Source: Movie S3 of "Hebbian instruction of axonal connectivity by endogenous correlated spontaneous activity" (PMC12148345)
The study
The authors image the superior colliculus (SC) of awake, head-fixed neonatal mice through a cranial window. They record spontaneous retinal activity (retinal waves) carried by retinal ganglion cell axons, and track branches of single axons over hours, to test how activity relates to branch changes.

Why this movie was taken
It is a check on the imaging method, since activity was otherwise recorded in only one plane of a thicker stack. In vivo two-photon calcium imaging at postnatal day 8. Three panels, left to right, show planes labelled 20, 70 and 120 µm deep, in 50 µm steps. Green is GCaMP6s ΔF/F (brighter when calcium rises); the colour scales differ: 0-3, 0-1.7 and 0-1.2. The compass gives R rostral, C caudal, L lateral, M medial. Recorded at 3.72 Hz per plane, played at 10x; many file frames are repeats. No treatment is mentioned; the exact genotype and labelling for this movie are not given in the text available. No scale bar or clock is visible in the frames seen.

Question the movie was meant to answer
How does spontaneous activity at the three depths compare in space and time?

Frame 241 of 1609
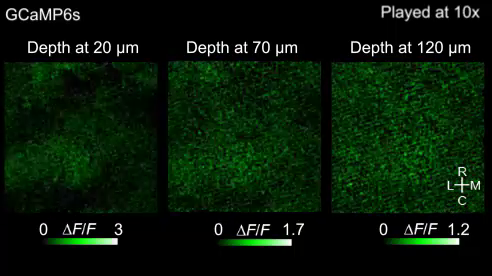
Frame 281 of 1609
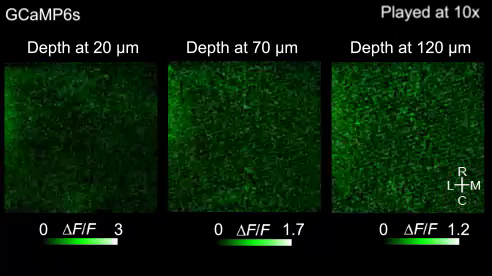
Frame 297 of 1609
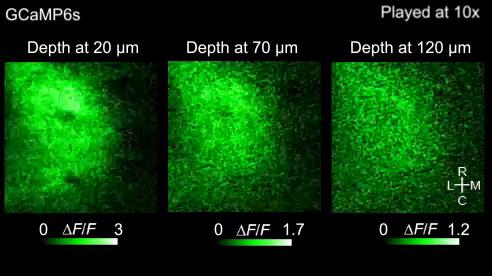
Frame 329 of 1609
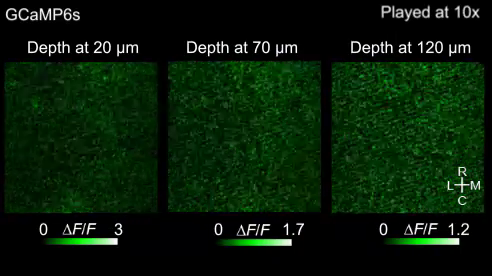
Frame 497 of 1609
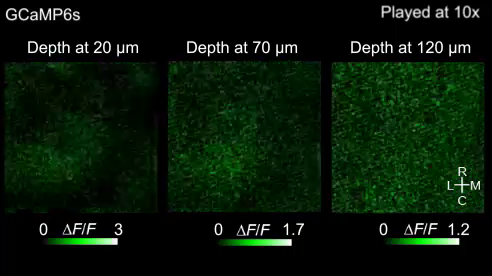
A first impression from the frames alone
A short oblique streak turns on repeatedly between waves at one fixed place and one depth. Seen: the streak has nearly the same position and slant in frames 92, 690, 736, 827, 833, 919, 1379, 1425, 1471 and 1473, with no clear partner at 70 or 120 µm. It is absent in other rest frames such as 598, 1103 and 1287. Some bouts last many tens of file frames (about 826-925), which is long for one isolated GCaMP6s transient. Inference: a stretch of axon branch or a few boutons is active out of step with the waves. This matters because the study asks how activity relates to branch changes, and such asynchronous activity would be missed by wave-based analysis. A labelled dendrite or another cell process is possible.

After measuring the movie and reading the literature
A small spot flickers between retinal waves
In one newborn mouse, a spot about 12 by 5 micrometres near the surface of the visual midbrain lights up repeatedly between retinal waves, but neurons of many types glow in this mouse and five of its eight main bouts began just after the tissue moved, so it cannot be called an axon branch.

What cannot be settled comes first. The movie holds only processed signal, with no marker, raw fluorescence or behaviour, so the identity of the cell and the cause of its activity are untested. The figure panel of this experiment (S1H) could not be opened; only its legend was read.

What is seen: a short slanted spot comes and goes between retinal waves in the shallowest plane. It shows in 10 of 10 cited frames and is absent where said to be. It is the strongest quiet-time hot spot of that plane, about 12 by 5 um, fixed in place and slant, reaching 0.75 dF/F against 0.20 around it. Nothing at the same position follows it at 70 or 120 um. It is not unique: four other sites flicker between waves, two of them shallow and correlated with each other but not with it.

The proposed meaning, an axon stretch firing out of step, is not supported. The S1H legend names a Snap25-2A-GCaMP6s mouse, a line that labels neurons generally. A firing retinal axon in Fig. 1E lights many branches; here one compact object lights up. In movie S5 the channel labelling collicular neurons has 7 compact spots active between waves, though 2 of its 6 strongest sites do not persist; the bulk-axon channels of S2 and S6 have none. A small superficial neuron or thick process is the best inference, at about 60%. An axon is not excluded.

The timing needs care. Five of 8 main bouts begin within 12 file frames after tissue motion (1.6 expected, p=0.004). This holds at four thresholds, but at only 1 of 5 active sites, and the test was chosen after a looser one found nothing. Bout ends show no such link, and two other sites are higher before motion. The baseline filter could make false plateaus between motion dips, but a simulation that recovers injected plateaus in 60 of 60 trials finds none in the streak. A change of focus remains open: texture elsewhere changed unusually across 5 of 20 motion episodes, yet at only 1 of the 5 motion-linked onsets. Movement-evoked firing and refocusing therefore both remain.

Whether the spot joins waves is unknown: in 6 of 6 waves the surround is as bright or brighter.

The texts read do not mention it. The axon analysis used sparse retinal labelling, so its conclusions are not threatened. The nearest paper opened, PMC6775252, images single V1 neurons at P8-P14 and sets sparse events aside; what is left is one spot in one mouse's colliculus.

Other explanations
1) Focus shift of a fixed bright cell after tissue movement (about 15%). For: 5 of 8 bout onsets follow motion; two other sites are higher before motion, the opposite sign; fine texture elsewhere changes more than the control 95th percentile across 5 of 20 motion episodes (1 expected; means 5.99 against 5.73, control SD 0.41). Against: at the five motion-linked onsets the texture change sits at the 5th, 59th, 87th, 87th and 96th control percentile, so only 1 of 5 is exceptional; centroid stable. Not excluded.
2) False plateau made by the 50-frame top-hat filter between motion dips (about 3%). The Methods do apply it. A first simulation was negative. With strict motion episodes the streak correlation is -0.08 (50-frame window) and -0.18 (80), p 0.80 and 0.95; 80-83% of on frames lie outside the boxes. Positive control: an injected artefact of 40 grey levels was found in 60 of 60 trials, of 20 in 40-41 of 60. It may contribute at another site (c: p 0.044 and 0.021). The filter can still clip or split true long bouts.
3) A stretch of RGC axon or boutons (about 10%). For: elongated. Against: label not axon-specific; no arbor lights up with it, whereas firing axons in Fig. 1E light many branches. Not excluded.
4) Dendrite or non-retinal afferent (about 12%): not excluded.
5) Noise or compression: rejected.

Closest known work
Nearest opened: PMC6775252 (P8-P14 mouse V1, two-photon, single-neuron rasters). Same: neurons imaged by calcium before eye opening. Differs: V1; events with under 20% participation were set aside, so sparse activity was not analysed. What would be left as new is only the place (superficial SC at P8), from one spot in one movie.
PMC5611364, opened: uncorrelated firing in mouse V1 in the retinal-wave period, by electrodes and largely within bursts. PMC12148345, source, opened: axon firing out of step with waves, under sparse RGC labelling. PMC12121936, opened: z-plane movement gives false-positive calcium signals, worse in small structures; this is rival 1. PMC10667433, opened: horizontal neurons of superficial SC have somata at about 134 um, a poor fit for 20 um. PMC13556013, opened: Cajal-Retzius neurons in cortical cultures, an analogy only. PMC3962269 was not available.

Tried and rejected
Noise or codec. Lateral shift: centroid stable. Dark vessel-side lobe in the first correlation map: on-minus-off there is 0.2 against 58 at the streak without ring referencing. Bipolar processes: tails not along the axis. First motion-edge test found nothing (16.9 against 16.6 frames) because wave fronts had been counted as motion; the stricter test on onsets gave p=0.004 and is post hoc; bout offsets show no link to motion (2 of 8, 1.6 expected). The same onset test at the four other active sites gave no link at any threshold (p 0.095 or more). Mean level after motion: streak up (p about 0.002 for the difference), two 20 um sites down. Filter plateau: rejected with a positive control. First compact-spot scan of S2, S5 and S6 let wave-edge sites through and was replaced by a check.

